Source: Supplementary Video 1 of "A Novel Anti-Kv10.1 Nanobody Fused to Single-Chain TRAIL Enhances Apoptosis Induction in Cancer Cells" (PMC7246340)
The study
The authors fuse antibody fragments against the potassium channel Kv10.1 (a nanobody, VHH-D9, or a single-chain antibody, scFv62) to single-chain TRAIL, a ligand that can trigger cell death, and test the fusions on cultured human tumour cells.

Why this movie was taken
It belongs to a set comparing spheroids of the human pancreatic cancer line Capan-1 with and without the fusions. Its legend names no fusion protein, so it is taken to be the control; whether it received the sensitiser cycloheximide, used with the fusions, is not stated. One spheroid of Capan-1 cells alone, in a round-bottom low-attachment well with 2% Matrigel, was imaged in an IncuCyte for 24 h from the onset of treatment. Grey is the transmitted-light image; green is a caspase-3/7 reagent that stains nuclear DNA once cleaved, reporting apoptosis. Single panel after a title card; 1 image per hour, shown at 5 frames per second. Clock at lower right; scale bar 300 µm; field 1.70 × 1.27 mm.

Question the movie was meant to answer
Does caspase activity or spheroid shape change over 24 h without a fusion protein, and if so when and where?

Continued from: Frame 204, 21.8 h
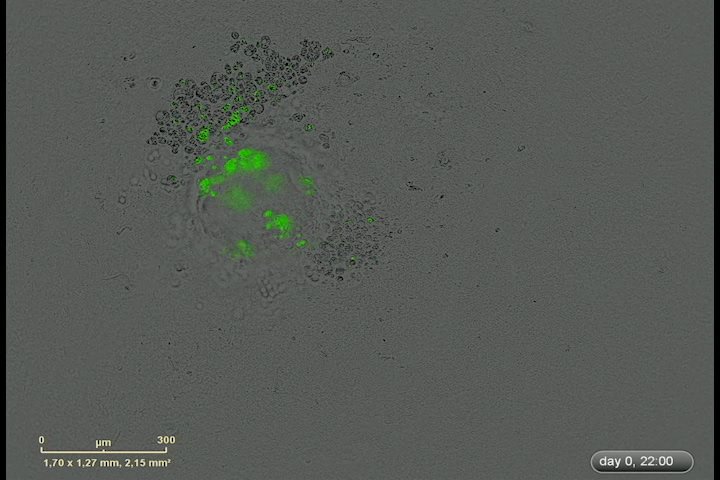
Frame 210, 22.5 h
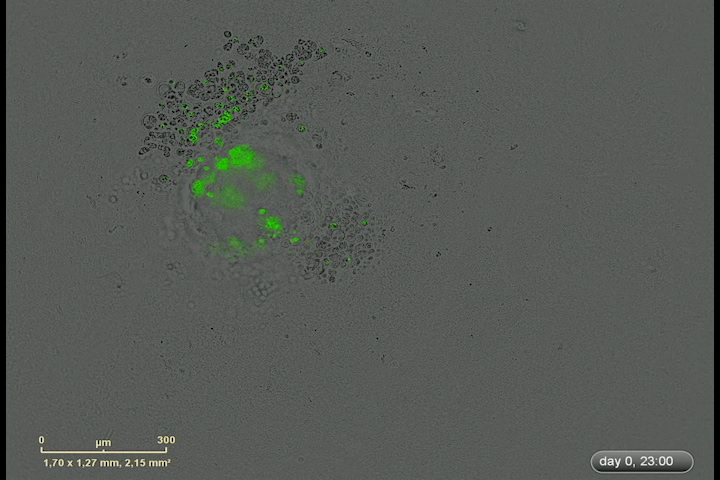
Between 22 and 23 h, the clearest new caspase-3/7 activity is outside the Capan-1 spheroid. After allowing for a field shift of about 20 µm, one or two more cells turn positive among the small loose cells beside the flank away from the crowd. Most of those cells stay negative, so sparse anoikis in weakly attached cells is plausible. Drug-related priming, or positive cells drifting into focus, remains possible.

In the spheroid, the central dying group hardly moves but becomes more compact, which further weakens outward extrusion. A distinct spot appears between it and the far margin, either a newly activated cell or a fragment from the group. The far-margin patch that had sharpened now spreads and softens, again favouring focus or tilt. The large patch nearest the crowd persists, with a rounder signal beside it on the flank.

The crowd loosens slightly and one positive clump opens, while the isolated cell stays positive. The spheroid's rim, still about 300 µm across, shows no break-up.

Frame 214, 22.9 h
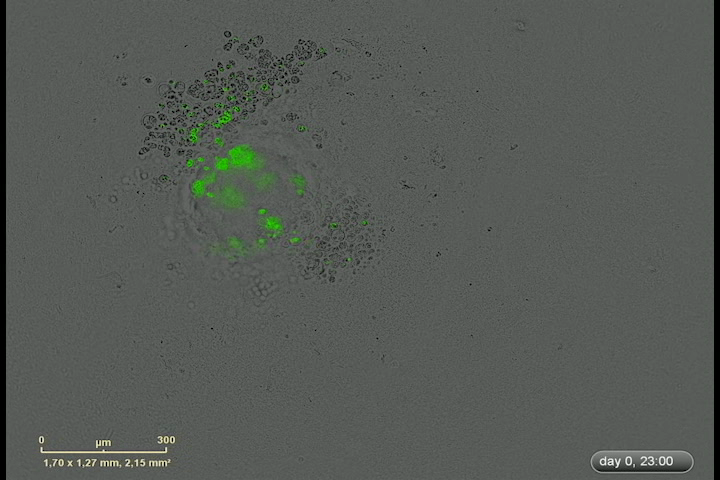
The Capan-1 cells show no further change here, because the clock still reads 23:00 and this is the same hourly image held on screen. Identical caspase-3/7 patches and cell positions therefore cannot count as evidence that apoptosis has stopped.

By 23 h, the spheroid has kept its rim and cohesion without a named fusion protein, although about a fifth of its projected area carries caspase-3/7 signal. That signal appeared by 1 h, grew steadily to about 13 h, first by adding sites and then mostly as enlarging patches, and has since stayed nearly level while regrouping, with a few later activations among loose cells. Most signal lies in separate clusters near the flanks and margin, with fainter, blurred patches over the middle whose depth is unresolved, so a starved core is still not shown. Meanwhile small cells, mostly caspase-negative, have gathered beside one flank as its rim drew inward. The background death probably combines turnover and poor adhesion, but a contribution from cycloheximide cannot be excluded.

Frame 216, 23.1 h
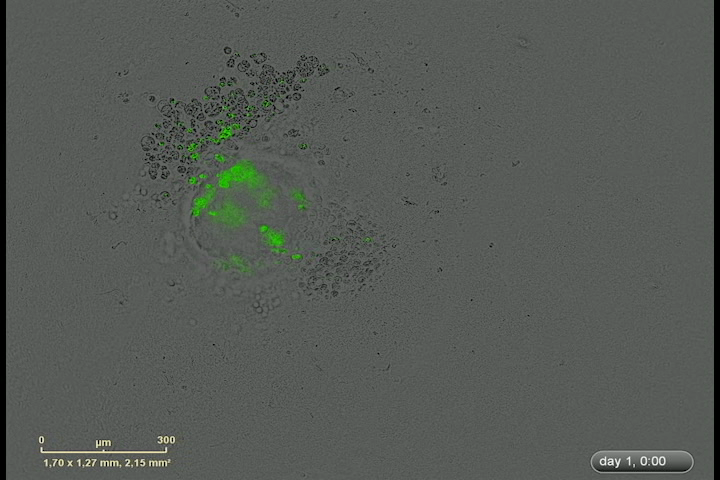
At 24 h the Capan-1 spheroid is still a cohesive ball about 310 µm across, and the last hour brings no clear new wave of apoptosis. After allowing for a field shift of about 40 µm, the large caspase-3/7 patch nearest the crowd and its rounder neighbour join into one mass. The spot that had stood apart from the dying group on its side toward the spheroid's middle now touches it, while the spot on its other side, toward the small loose cells, stays separate. Dying cells packed together by living neighbours would fit, but signal blurring across the gaps is equally possible. The spot that appeared last hour between that group and the far margin has almost faded, suggesting focus or tilt.

Among the small loose cells, two weak positives also disappear, so I should not have favoured anoikis for last hour's gain there: drift through focus is more likely. The isolated cell beside the crowd stays positive, which keeps it the cleanest case of late activation. Over 24 h, background death is early and patchy, and its persisting signal is not accompanied by spheroid break-up.

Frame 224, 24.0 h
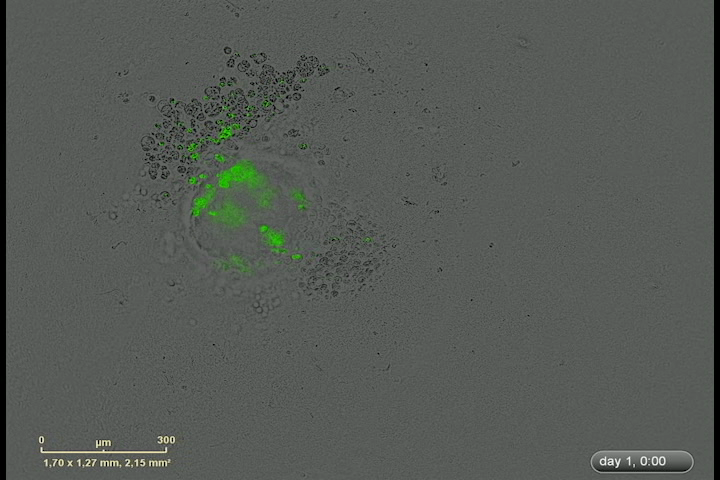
The Capan-1 cells show nothing new here: the clock still reads day 1, 0:00, and every caspase-3/7 patch and loose cell keeps its place because the final hourly image is being held. This stillness is not evidence that apoptosis has stopped.

The movie's answer therefore rests on the images up to 24 h. Without a named fusion protein, executioner-caspase activity is detectable by 1 h, its signal grows until about 13 h, when it covers nearly a fifth of the spheroid's outline, and it then stays nearly level while the patches regroup. DNA-bound dye can outlast caspase activity, so persistent patches record past death, and only occasional new positives, such as the isolated cell at 18 h, suggest later activation. The spheroid keeps its rim and cohesion but narrows from about 350 to 310 µm, mainly on the flank where small, mostly caspase-negative cells gather. Any fusion effect would have to exceed this background, whose cause, including possible cycloheximide, remains unresolved.

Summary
Capan-1 cells hold together as an epithelial-like spheroid, while a crowd of rounded cells lies loose beside it. Active caspase-3/7 frees a dye that binds nuclear DNA, so lasting signal marks cells that have reached apoptosis, not necessarily current enzyme activity. At 0 h no clear signal was visible, but part of the spheroid was out of view. By 1 h a few points marked its side away from the crowd, some in poorly integrated edge cells, and a minority of crowd cells. From 2 to 7 h positive sites multiplied across the spheroid and crowd, covering about a tenth of the spheroid's outline. From 7 to 13 h they enlarged into patches covering nearly a fifth. From 13 to 24 h the area stayed nearly level while patches joined, split and shifted; one isolated cell shrank and turned positive at 18 h. From about 7 h, small, mostly negative cells gathered beside one flank, whose rim drew inward. The spheroid stayed cohesive throughout. What triggered the background death, including possible cycloheximide, is unknown.

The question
Yes, both change without a named fusion. Caspase-3/7 signal is detectable at 1 h, grows about as much from 7 to 13 h as in the hours before, then levels off at about a fifth of the spheroid's area, in patches near flanks and margin and over the middle; late patches may record past activity. The outline narrows from about 350 µm until 7–8 h to roughly 310 µm at 20–24 h, mostly by retreat of one flank, without break-up. Whether volume falls is unknown, because depth is unresolved. In the two fusion-treated Capan-1 movies of the set, identified by their title cards, signal is weaker than here at 7 h but about three times larger over the field by 24 h, covering most of the spheroid. So the fusions' mark is a late surge, not early caspase. One spheroid per condition and uncertain cycloheximide exposure limit this.

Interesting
First, apoptotic signal gathers into discrete patches, and one dying group moves roughly 55 µm through the ball from 19 to 21 h while others stay put. Living neighbours may pack and push dying cells, or death may spread locally; sure of clustering, unsure of cause. Track labelled nuclei and caspase by light-sheet imaging, with and without myosin inhibition.

Second, small, mostly caspase-negative cells accumulate from the border outward from about 7 h, beside a cell that stays in focus, and one caspase-positive cell at the rim at 8 h drifts about 100 µm out with them by 24 h. The spheroid probably sheds living cells, though settling of unseen cells is possible. Label the spheroid before adding unlabelled loose cells, and test viability and regrowth.

Third, the outline narrows while fine detail within the spheroid fades by about half relative to the crowd, which stays sharp. The spheroid may be rounding up from a flatter disc, lifting its upper cells out of focus, or losing cells from one flank; tilt is also possible. Measure height and volume hourly using z-stacks, with an actomyosin-inhibited comparison.

